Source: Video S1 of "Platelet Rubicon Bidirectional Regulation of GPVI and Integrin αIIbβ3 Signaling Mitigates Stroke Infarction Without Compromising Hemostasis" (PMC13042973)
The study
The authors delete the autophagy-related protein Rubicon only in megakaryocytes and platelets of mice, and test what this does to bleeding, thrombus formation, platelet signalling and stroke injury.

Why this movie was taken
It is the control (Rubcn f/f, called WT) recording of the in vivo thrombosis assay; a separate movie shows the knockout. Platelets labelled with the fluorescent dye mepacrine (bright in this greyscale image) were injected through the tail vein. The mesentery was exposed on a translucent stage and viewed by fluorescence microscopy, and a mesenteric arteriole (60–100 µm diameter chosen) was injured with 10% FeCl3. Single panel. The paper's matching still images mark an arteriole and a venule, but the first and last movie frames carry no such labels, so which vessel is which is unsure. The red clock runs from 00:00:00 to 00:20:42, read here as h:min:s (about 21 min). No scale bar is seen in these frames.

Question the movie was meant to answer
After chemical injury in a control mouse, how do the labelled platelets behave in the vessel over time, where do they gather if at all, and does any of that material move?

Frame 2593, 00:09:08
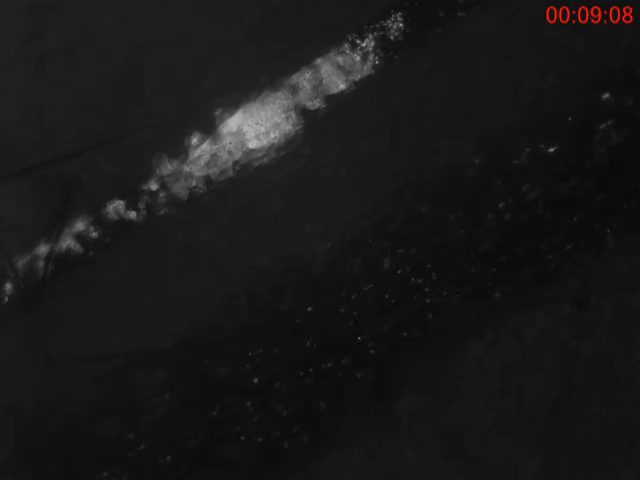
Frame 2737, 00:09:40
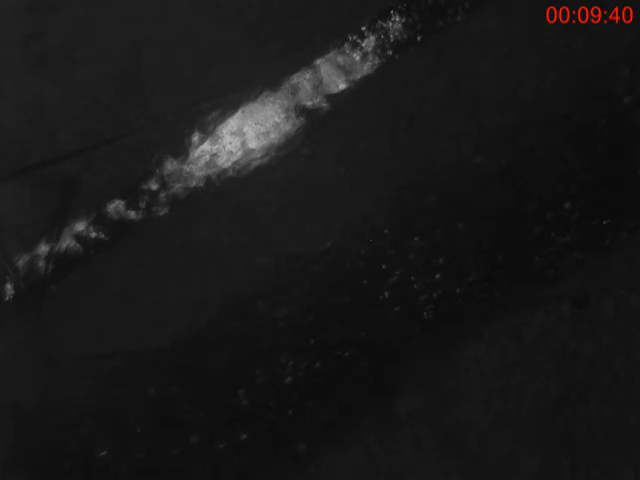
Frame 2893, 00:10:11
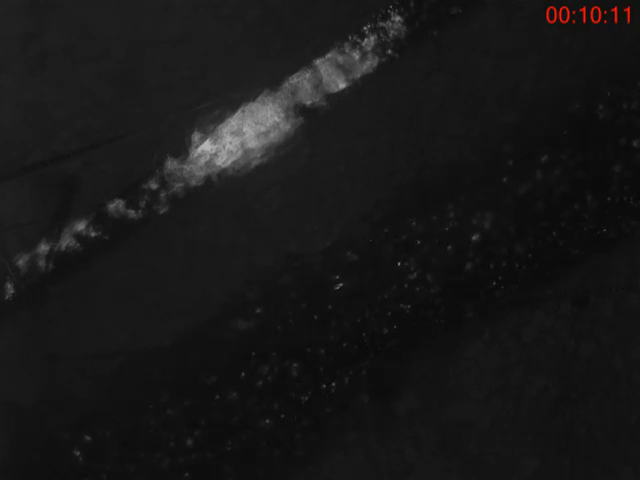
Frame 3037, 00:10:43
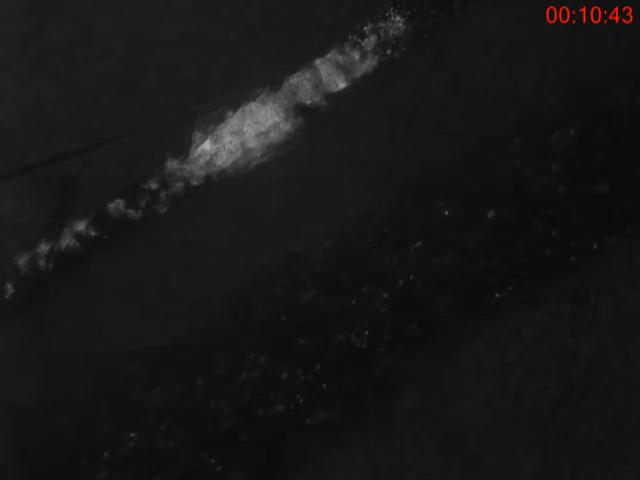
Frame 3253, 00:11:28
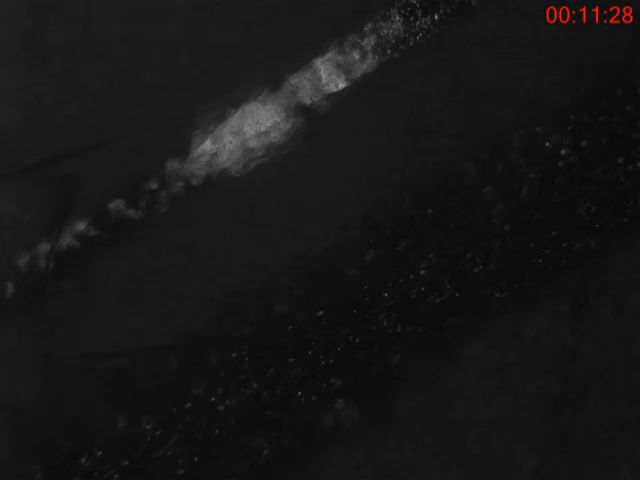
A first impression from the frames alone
Lasting cross-bands in the straight-sided part of the thrombus. Seen: from about 08:50 to the end this column is divided by alternating brighter and darker bands crossing the vessel. Several keep their place for minutes while overall brightness falls, and the other large mass is not banded this way. Established: layered thrombi formed in flowing blood can show alternating platelet-rich and red-cell or fibrin-rich layers. Inference: the bands could be successive layers laid down at an advancing upstream face, with unlabelled red cells or fibrin between. They could also be seams between the original separate clumps, or folds of a constricted wall. The notes mention darker bands only as uneven packing.

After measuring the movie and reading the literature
Some clot bands are old joins between clumps
In one blocked small artery of a control mouse, three of five dark zones in or beside the straight part of the clot last to the end of the movie, and all three go back to gaps or edges between platelet deposits seen before the clot closed up, although what fills them is unknown.

No red-cell or fibrin label, depth section, flow measurement or second control animal is available, so what fills the bands, and whether they lie at an upstream face, is untested. The rest concerns one vessel.

When this control arteriole blocks, the clot beyond its bulky centre looks cut by darker zones. They are real: well above frame noise, visible in raw crops, and two hold their place through a refocus. Of five zones, three last to the end of the movie: a notch at s 182 and bands at 212 and 241. Column profiles four minutes apart correlate at 0.75, against a chance level of 0.32.

The first reader's picture needs narrowing. The band at 266 fades. The wide gap at 288 fills, and the dark feature seen there later is a rounded patch, not a band. Some bands span only part of the vessel, and the pattern shifts inside near frame 3300. The neighbouring mass is smoother but keeps a seam of its own and is at least as persistent.

Where did the zones come from? At frames 1775-2000 the future column is a row of separate platelet clumps. The zones at 182, 212 and 288 are the spaces between them; two of these three last. The band at 241 is the edge of a deposit laid on the open side of one clump. Band 266 first appears as the growing front passes. So within the column itself one band of three is a gap between clumps, and two are tied to growth at the open face. The clot does lengthen there, its front moving from s 240 to 342.

A lineage test supports early origin, with limits. The two-dimensional pattern at frames 1850 and 2000 matches later frames best at zero shift in 10 of 10 comparisons, but from 2200 and 2389 in only 5 of 10. The row-averaged band profile does so in 6 of 20, never from frame 3850 on. Late identity therefore rests on continuous tracking.

Both of the reader's ideas are partly right. Wall narrowing fits only the notch. The valley at 241 keeps over half its neighbour's brightness, so it is not free of platelets.

The knockout clot keeps no pattern past half a minute because it keeps moving and shedding; one movie each shows no genotype effect.

The paper counts occlusion and emboli and does not discuss bands, though Fig. 2D shows lumpy clots. Clots made of separate aggregates with gaps and merger zones are known from fixed vein wounds. This is a modest, single-vessel live example of a known kind.

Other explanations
1. Layers laid at an advancing, perhaps upstream, face (lines-of-Zahn type). For: the front advances; 266 appears at it; 241 is the edge of a deposit laid on the face side, so 2 of the 3 bands inside the column fit face growth. Against: 182 and 212 are gaps between clumps; no regular series; 266 fades; the 241 valley keeps over half its neighbour's brightness (59 against 96 at frame 3000, background about 20), so it is not free of platelets. Red-cell or fibrin layers: untested. About 25% as the main cause; a contribution from face growth is likely.
2. Wall folds or constriction. For: narrowing at 182 (21-25 px against 35-41 px in the mass at frames 2520-4700). Against: widths at 213 and 241 are 28-37 px, overlapping the bright peaks (30-42 px). Fits the notch only; 5% for the set.
3. Focus or depth. Against: two bands survive a refocus in place. Depth differences may add contrast in wide-field images. 7%.
4. Detrending or compression. Against: bands visible in raw crops and tracked without background division. 3%.

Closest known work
Nearest: PMC8445961 (opened, passages). 3D electron microscopy of mouse jugular puncture clots: growth from separate nucleated platelet aggregates, with gaps and possible merger zones. Same: clot built of discrete aggregates with visible boundaries. Differs: vein wound, fixed samples. Left as new: following such gaps live into an occluded arteriole clot, in one vessel.
PMC8384252 (opened, passages): review; FeCl3 rat carotid clots with platelet clumping first, then red cells and leukocytes in fibrin with platelets at the anterior side; mouse FeCl3 clots with compact and less dense areas. Differs: no live origin of the zones.
PMC7653917 (opened, passages): ligated carotid thrombi, dense core and looser outer layer, few red cells; no cross-bands in passages read.
PMC13453558, PMC4627739, PMC5576334: opened, passages; nothing on bands found.
PMC12354992 (lines of Zahn case report): seen in search only.

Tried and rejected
My earlier reading that most bands are seams and that zone 288 persists was narrowed: counts and raw crops show the 288 gap fills and the late dark patch is a different shape. Whole-column comparison before and after 08:25 gave r -0.30 to 0.44, dominated by the moving front. Row-averaged lineage failed from frame 3850 on. The same 2D lineage test in the central mass gave rank 1 in 15 of 20, equal to the column's 15 of 20, so retention of early structure is not special to the column. The printed result of a check was cut before its last sections (valley list at early frames, 288 profile), which are not used. Flow direction could not be measured. Drift: the upper-left tissue patch moved about 1 px or less (one failed fit at frame 1700), the venule-side patch up to 9 px late, so shifts of 2-3 px late are not interpreted. Literature searches found no live account of seams or Zahn-like bands in FeCl3 arterioles.

